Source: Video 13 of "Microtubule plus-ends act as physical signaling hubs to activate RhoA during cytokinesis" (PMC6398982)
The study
The authors film dividing Drosophila S2 cells, flattened on concanavalin A-coated glass, by live TIRF microscopy, which shows mainly what lies close to the coverslip. They follow where cytokinesis regulators sit relative to microtubules and the cell cortex, and test which kinases matter.

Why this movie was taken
It is a drug wash-in experiment. The cell co-expresses Dm MKLP1-EGFP (a kinesin subunit of the centralspindlin complex; green in the merge) and Tag-RFP-T-α-tubulin (microtubules; red). Medium containing the Polo kinase inhibitor BI 2536 (1 µM) was exchanged into the dish after anaphase onset, between 01:20 and 02:50 on the clock. Panels: top left, microtubules (MT); top right, MKLP1; bottom left, merge; bottom right, clock (min:s) and, later, the label "+ BI 2536". Frames are stated to be 5 s apart; the clock runs from 00:00 to 08:50. Scale bar 5 µm. Neighbouring cells are partly in view.

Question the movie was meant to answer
Does inhibiting Polo kinase change where MKLP1 is found on microtubules in a dividing cell, or not?

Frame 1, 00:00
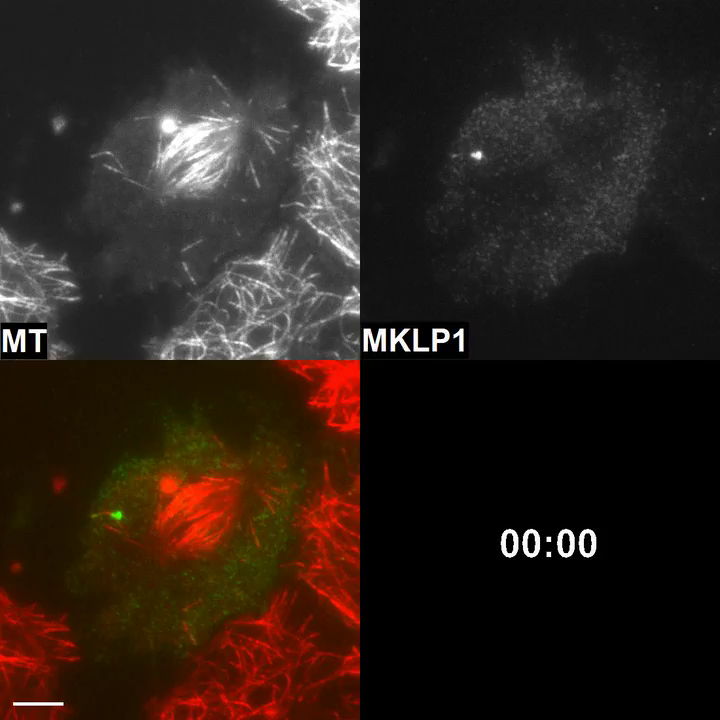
This S2 cell is in mitosis, with centralspindlin not yet visibly loaded onto its microtubules. Centralspindlin pairs the kinesin MKLP1 (Pavarotti in flies) with a RhoGAP subunit. In other work, Cdk1 phosphorylation restrains its microtubule binding until anaphase, when Cdk1 activity falls and Aurora B promotes its clustering. It then moves toward plus ends, bundles antiparallel microtubules into the midzone and, by recruiting the RhoGEF Pebble/Ect2, helps switch on Rho and contractile-ring assembly at the equator. Polo is known to support that Ect2 step. The wash-in asks whether MKLP1's position on microtubules also depends on continuing Polo activity.

At this moment microtubules form a compact spindle of thick, roughly parallel bundles, with only sparse astral microtubules reaching the cortex. That fits metaphase or the very start of anaphase; without a chromosome marker I cannot say which. MKLP1 is scattered as faint puncta across the cell's basal surface, dimmer beneath the spindle and without enrichment along its fibres or at microtubule tips. The single bright MKLP1 focus near one edge may be a midbody remnant from an earlier division. Neighbouring cells carry dense interphase-like microtubule networks and little visible MKLP1, probably because they express little of the reporter or hold it in nuclei above the TIRF field.

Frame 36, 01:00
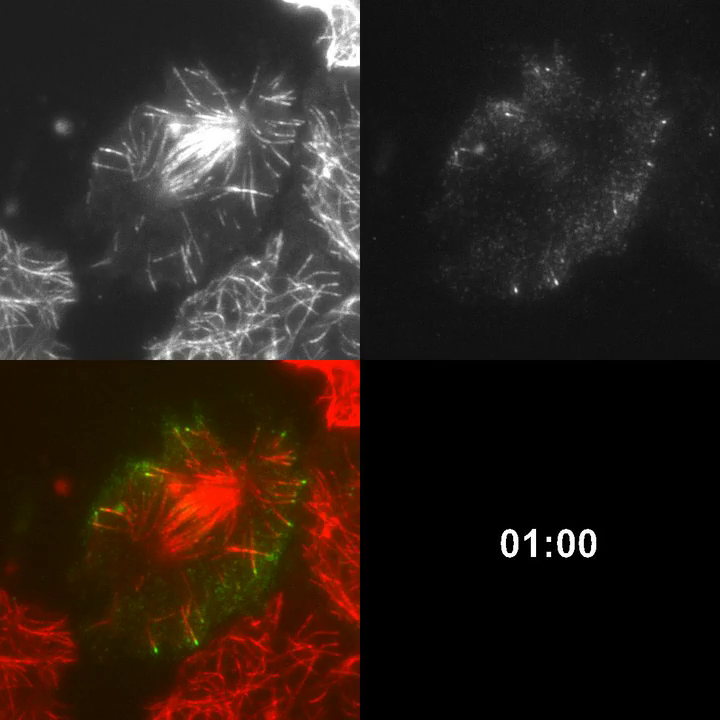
The cell has begun loading centralspindlin onto the plus ends of its astral microtubules, which fits Cdk1 activity falling at anaphase onset. The first labelled microtubule ends appear at 00:15-00:20, on isolated microtubules near the lower cell margin and beside the bright focus. More puncta follow from 00:30, and by 01:00 bright puncta cap the outer tips of several asters. Over the same minute more and longer astral microtubules reach the cortex, giving MKLP1 more ends near the coverslip. The shift from scattered spots to tips suggests regained microtubule binding, with plus-end-directed movement, known for fly centralspindlin in vitro (PMC4838857), or direct tip capture placing it there; these frames cannot separate the two.

The tips are labelled around much of the periphery, including beyond the spindle pole, so there is no equatorial bias yet. A faint MKLP1 haze at mid-spindle may be early midzone loading. All this precedes BI 2536, making it the Polo-active baseline. The bright focus near the edge has dimmed to about half, leaving its midbody-remnant identity uncertain.

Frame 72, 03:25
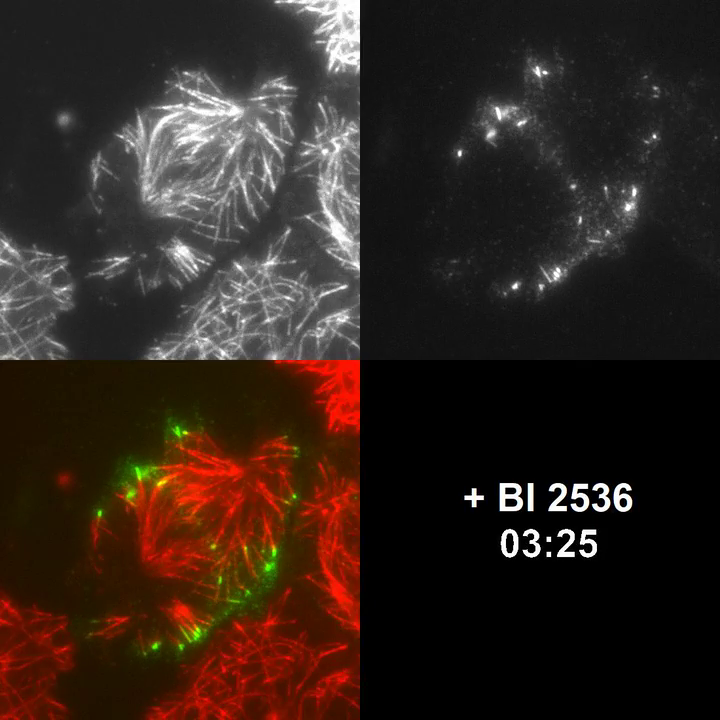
The cell has gone from a compact spindle to an anaphase array: the thick central bundles have given way to two asters, with arcs of microtubules curving between the separated poles. A further brush of microtubules near the lower margin converges on its own point, about 4 µm from the visible lower pole. It may be a satellite array, as this study describes in other cells, or part of an aster reaching down from above the TIRF field. MKLP1 clusters were already brightening by 01:20, and the bright edge focus had returned beside a microtubule bundle. When filming resumes they are larger patches and the scattered basal pool is depleted, consistent with Aurora B-driven clustering.

MKLP1 is now biased toward the equator. The brightest patches sit on the two flanks, joined by a faint midzone band. Polar ends are not yet clear: a strong cluster remains on the upper daughter's margin, weaker caps lie beyond the upper pole, and ends around the lower aster and its brush stay labelled.

This redistribution fell in the unfilmed exchange, so it may precede effective Polo inhibition. From 02:55 to 03:25, in BI 2536, equatorial labelling holds while polar caps weaken slightly. That argues against immediate general release, but the time in drug is still short. No clear furrow is visible.

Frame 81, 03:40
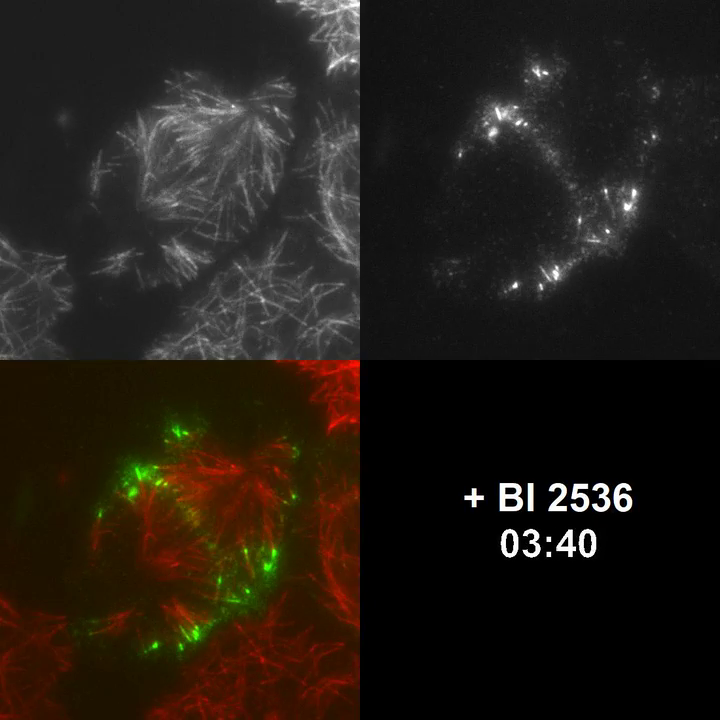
The cell is keeping centralspindlin on equatorial ends with BI 2536 in the dish, while its polar ends begin to lose it. The patches on both flanks are steady or very slightly brighter, and the midzone line joining them is more distinct. The cap on the isolated bundle beside the lower aster fades by about a third, yet the bundle itself stays in the TIRF field. That points to MKLP1 leaving this end, rather than the end shrinking away. Caps beyond the upper pole weaken too.

A drug-wide loss should strike all ends alike, so this selective fading looks more like the start of equatorial patterning. In untreated S2 cells, MKLP1 likewise first labels polar and equatorial tips and later leaves the polar ones, by an unknown mechanism (PMC6784142).

Steady equatorial MKLP1 weakens the idea that it needs ongoing Polo activity to stay on plus ends or the midzone. Nothing here independently shows how fully Polo is inhibited. Tubulin dims equally in neighbouring cells, so this is an imaging change, not depolymerization. There is still no clear furrow.

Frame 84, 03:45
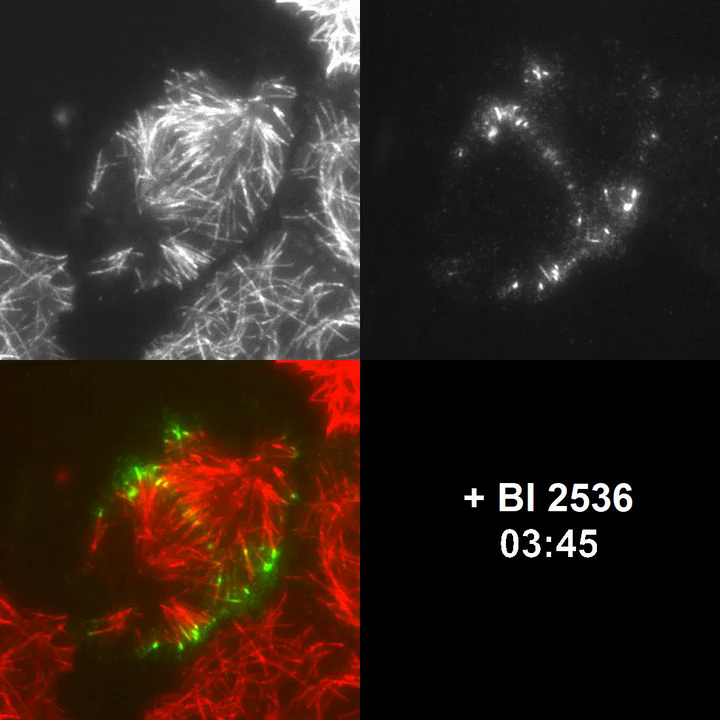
Over these 5 s the cell holds its centralspindlin pattern with BI 2536 present. The MKLP1 clusters on the two equatorial flanks, and those on the brush at the outer side of the lower aster, keep their positions and brightness. The midzone line between the flanks stands out a little more and resolves into a thin row of puncta where the two asters' microtubules meet, as expected if MKLP1 sits on plus ends or short antiparallel overlaps there.

Tubulin brightens sharply in the dividing cell and its neighbours alike, while MKLP1 does not change with it. The jump is therefore in the imaging of tubulin alone, not a burst of polymerization or a change of focus, and it leaves MKLP1 brightness readable. Both asters are intact, and MKLP1 still marks mainly outer microtubule ends rather than spreading along their length. So far the equatorial array shows no dependence on continuing Polo activity, though slower loss remains possible. No furrow is evident.

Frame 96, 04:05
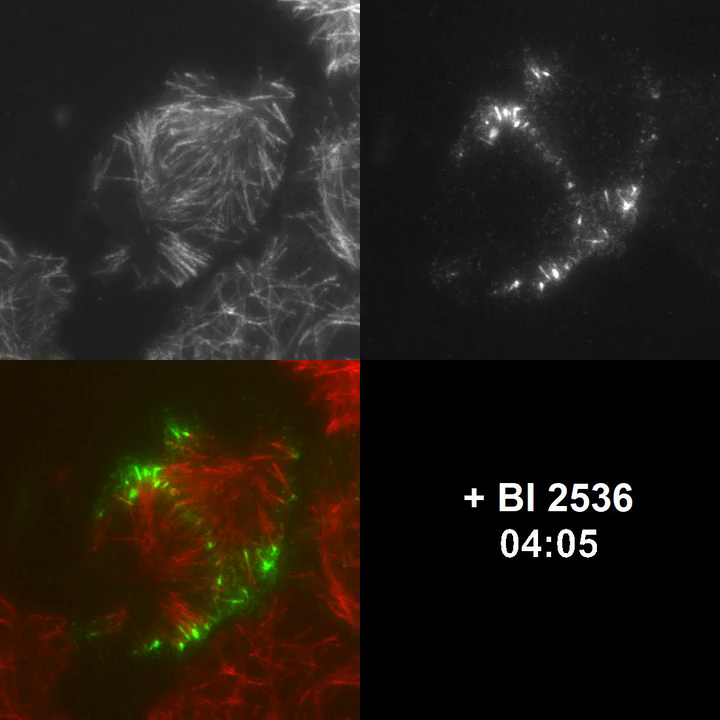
The cell is sharpening its equatorial bias over another 20 s in BI 2536: centralspindlin stays on both flanks and the punctate midzone row while polar ends keep losing it. The cap beside the lower aster loses more of its MKLP1 and the caps beyond the upper pole weaken, but microtubules still reach both places. MKLP1 is therefore probably unloading from these ends, rather than merely losing ends to occupy. The isolated bundle at the lower aster's side also changes orientation.

On the flank away from the neighbours the patch grows by roughly a tenth, and tips along the brush at the lower aster's outer side hold. Centralspindlin there is either held on stabilised ends or re-recruited as ends turn over; without photobleaching, these cannot be distinguished.

Loss that is confined to polar ends is hard to explain by a general Polo requirement for tip binding. Tubulin dims across all cells at 04:05, an imaging change that MKLP1 does not share. No furrow is evident.

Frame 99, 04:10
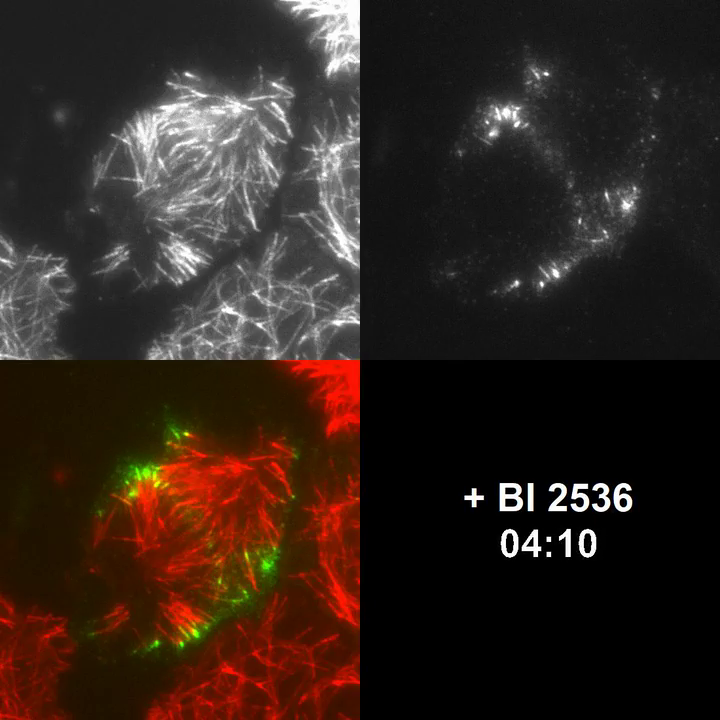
The cell keeps its equatorial centralspindlin in place over these 5 s, with no release from microtubules that could be attributed to BI 2536. The main MKLP1 clusters on both flanks and on the ends of the lower aster's brush hold their positions and brightness. The midzone row dims slightly and its puncta blur into a fainter haze, but it still links the flanks.

Because the flanks do not dim with it, the midzone change is local: a few midzone ends exchanging MKLP1, or moving slightly in depth, would do it. The tubulin jump in the dividing cell and its neighbours is again an imaging change that MKLP1 does not follow.

Both asters keep their layout, so MKLP1 still has a similar set of plus ends to occupy. Persistence across this interval adds modestly to the evidence against a rapid requirement for Polo at equatorial ends; slow loss remains possible. No furrow is evident.

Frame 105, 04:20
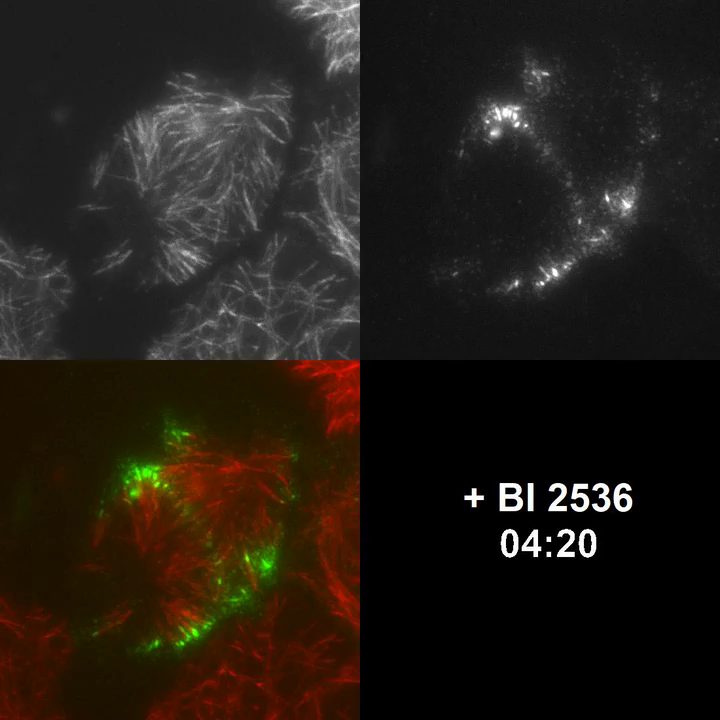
The cell keeps centralspindlin on its equatorial plus ends and midzone through another 10 s in BI 2536, while the polar cluster on the upper daughter's margin weakens. MKLP1 on both flanks and at the ends of the lower aster's brush stays in place. The midzone row, a haze at 04:10, is punctate again by 04:15, so its blurring was transient and not the start of release. The short microtubules that carry the upper-margin cluster are still there, so its fading again looks like loss of MKLP1 from polar ends rather than loss of the ends.

Microtubules are turning over or moving beneath this pattern: at the side of the lower aster away from the equator, a short microtubule appears where there was only a spot, by growth or by entering the TIRF field. It carries no obvious MKLP1 cap, which fits the equatorial bias, though a weak cap could be missed. Stable equatorial MKLP1 still argues against a rapid Polo requirement. No furrow is evident.

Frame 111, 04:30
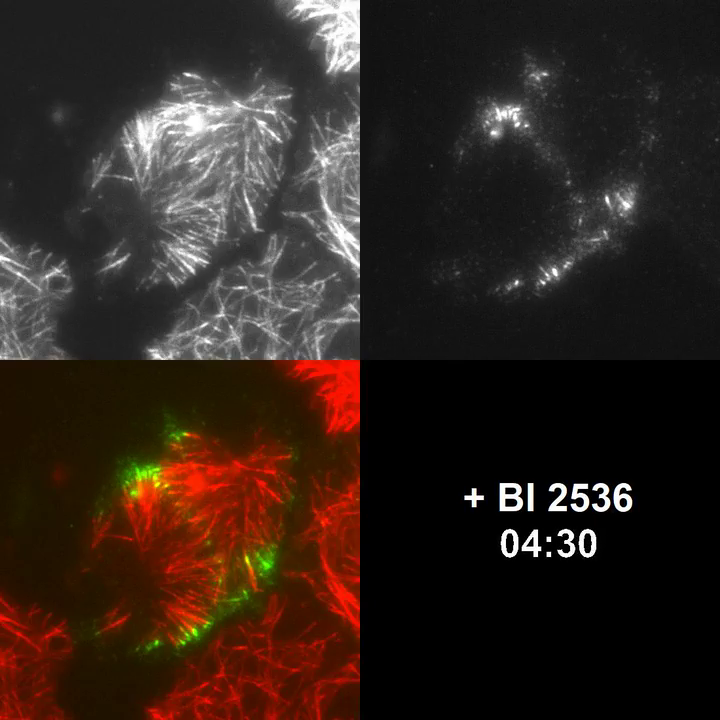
The cell is still holding centralspindlin on its equatorial plus ends and midzone in BI 2536, while individual microtubules come and go beneath it. The short microtubule that appeared at 04:20 on the side of the lower aster away from the equator has faded by 04:25 and is reduced to at most a spot by 04:30, although tubulin is then brighter in every cell. It therefore shortened or left the TIRF field. It never carried an obvious MKLP1 cap, whereas the capped ends on both equatorial flanks and the lower aster's outer brush largely persist. That contrast would fit MKLP1 marking longer-lived ends, but one microtubule cannot show that it stabilises them.

MKLP1 streaks still occupy the terminal stretches of microtubules rather than their whole length, and the midzone row remains faintly punctate. Equatorial MKLP1 brightness is unchanged, while the remaining caps beyond the upper pole are now faint. No furrow is evident.

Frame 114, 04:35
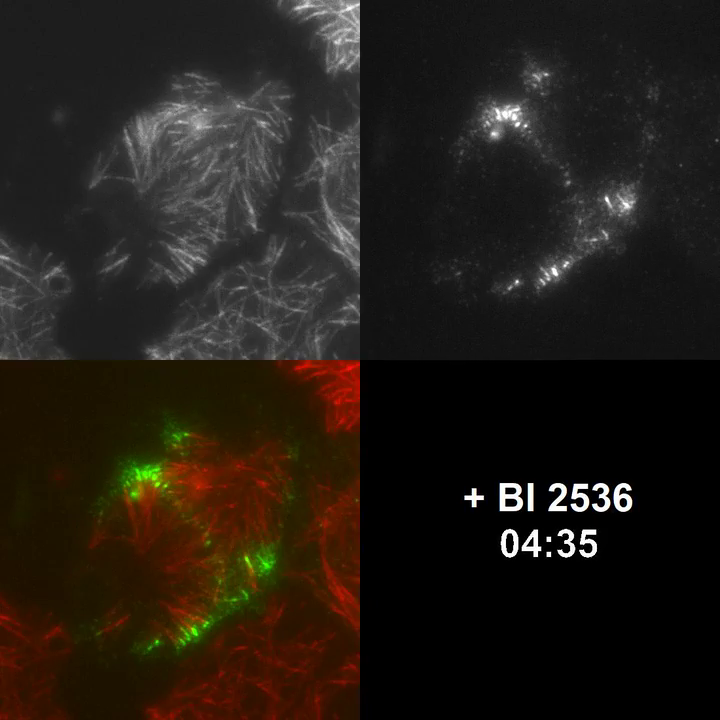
The cell keeps its centralspindlin array essentially unchanged over these 5 s in BI 2536. MKLP1 clusters on both equatorial flanks and at the ends of the lower aster's brush hold their positions, and the midzone row still links the flanks as separate puncta. On the flank nearer the neighbouring cells, MKLP1 still forms short streaks lying along microtubule ends, which fits continued binding to the terminal lattice rather than diffuse association with the cortex. That patch is marginally dimmer, too little to call release.

Tubulin dims in every cell without a matching change in MKLP1, so I count no depolymerization. Both asters keep their layout. At least 1 min 45 s after the exchange, this still argues against a rapid Polo requirement for keeping MKLP1 on equatorial plus ends, provided the drug is acting. No furrow is evident.

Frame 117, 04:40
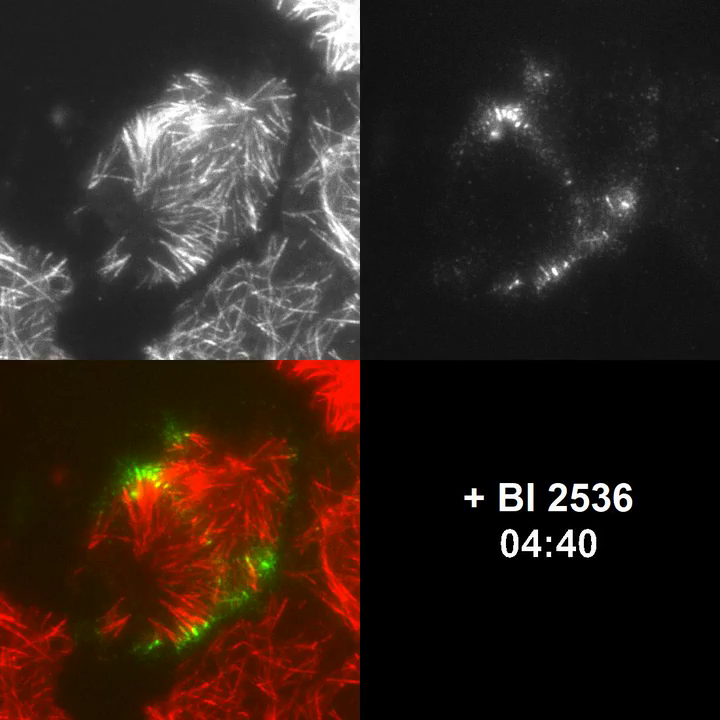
The cell is still holding its centralspindlin in place in BI 2536, with single ends changing inside a stable pattern. MKLP1 clusters on both equatorial flanks and along the ends of the lower aster's brush keep their positions, and the midzone puncta still link the flanks. On the flank nearer the neighbouring cells, one of two adjacent MKLP1 streaks weakens more than its surroundings and condenses to a bright spot, while the other persists. That could be loss of MKLP1 from one end, or that end shrinking or tilting out of the TIRF field. Because it affects one streak while the opposite flank keeps its full signal, it looks more like local turnover than drug-induced release.

Tubulin brightens in every cell, again an imaging change rather than polymerization. Both asters keep their layout, and no furrow is evident.

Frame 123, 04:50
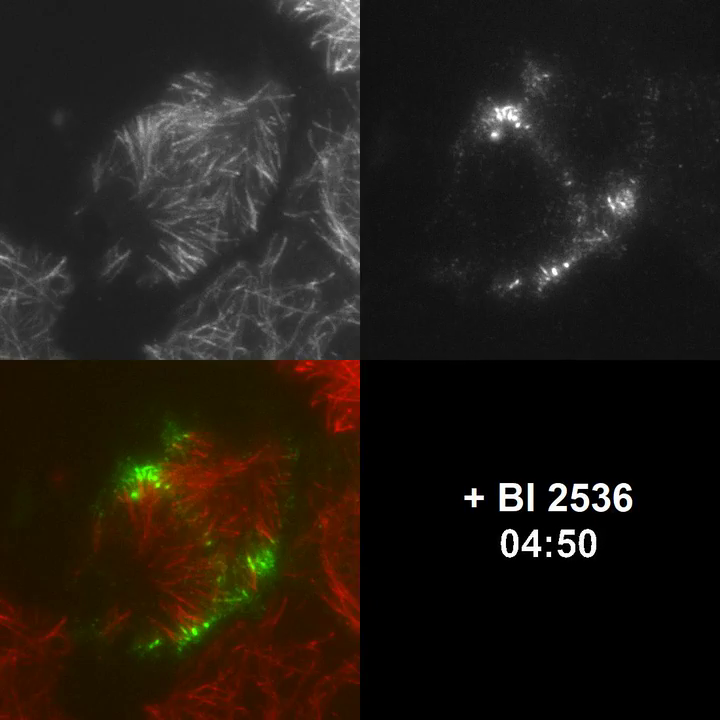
The cell still keeps centralspindlin on its equatorial plus ends and midzone after at least 2 min in BI 2536, and has now lost most of it from polar ends. MKLP1 clusters on both flanks and along the lower aster's brush stay in place through 04:45 and 04:50, and scattered puncta still link the flanks. On the flank nearer the neighbouring cells, where one streak had weakened at 04:40, MKLP1 now marks several short streaks and spots within the same patch. That favours local exchange, or ends moving in and out of the TIRF field, over the start of drug-induced release.

Caps beside the lower aster and beyond the upper pole have almost gone, and the cluster on the upper daughter's margin is about half its strength at 03:25, although short microtubules remain at these sites. A rapid requirement for Polo at equatorial ends looks less likely, provided the drug is acting, though slow loss remains possible. No furrow is evident.

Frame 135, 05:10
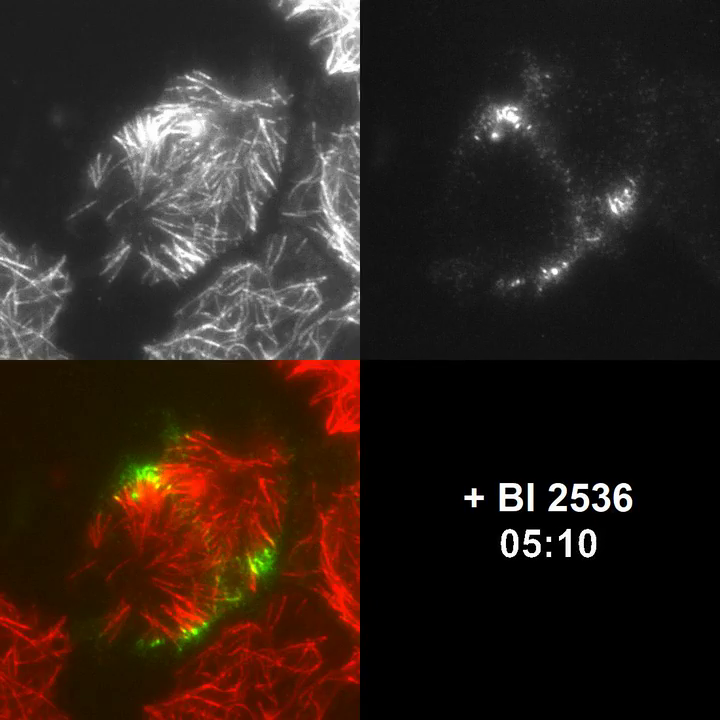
The lower aster is extending microtubules into the cortex on its polar side, while centralspindlin is restricted ever more to the equator. Where there was little more than a spot at 04:50, a short microtubule is clear by 05:00 and a second lies nearer the aster. Both remain visible when tubulin dims in every cell at 05:05, so they either grew or entered the TIRF field. Neither carries an obvious MKLP1 cap. The remaining caps beyond the upper pole and beside the lower aster are now barely above background, so polar ends both lose old MKLP1 and fail to load it.

MKLP1 keeps its patches on both equatorial flanks, its punctate midzone link and its clusters along the lower aster's brush. Tubulin beside the flank away from the neighbours brightens more than elsewhere, perhaps because microtubules are bundling or moving closer to the coverslip there. At least 2 min 20 s after the exchange, the equatorial pattern still shows no rapid dependence on Polo, and no furrow is evident.

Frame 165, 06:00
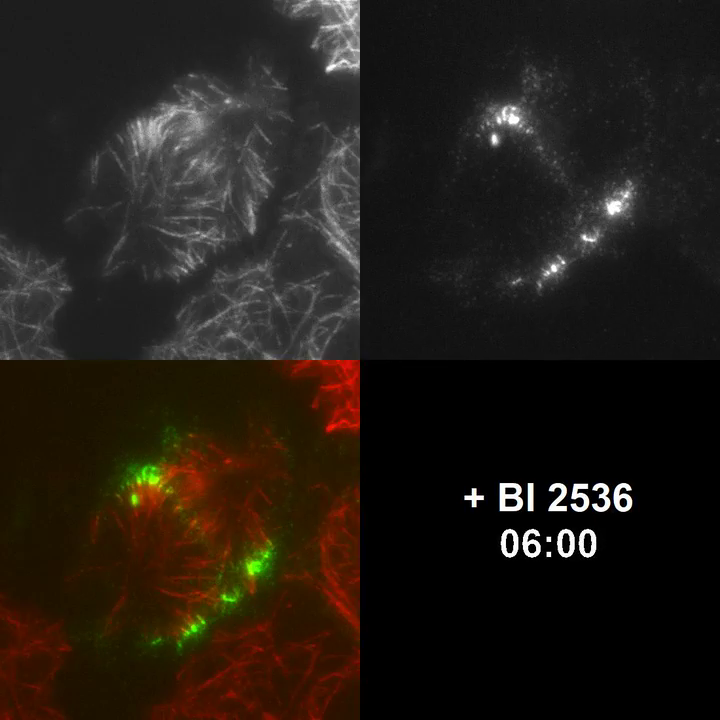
The cell is gathering centralspindlin into fewer, tighter equatorial clusters in BI 2536, rather than releasing it. On the flank nearer the neighbouring cells, the haze and short streaks of MKLP1 resolve into a compact patch, a brightening cluster where the two asters meet, and a row of puncta continuing along the lower aster's brush. The whole flank keeps about the same MKLP1, so this is mainly rearrangement within it. MKLP1 on the opposite flank stays strong, while the midzone link remains faint. Clustering or convergence of capped ends could produce this, but I cannot separate them.

The cluster on the upper daughter's margin fades to a faint haze, nearly completing the loss from polar ends. On the lower aster's polar side, microtubules lengthen, bend and reorient without obvious MKLP1 caps, so dynamic microtubules coexist with the equatorial bias. At least 3 min 10 s after exchange, equatorial MKLP1 shows no dependence on continuing Polo activity, provided the drug is acting, and the patterning of tips proceeds in its presence. No clear furrow is evident.

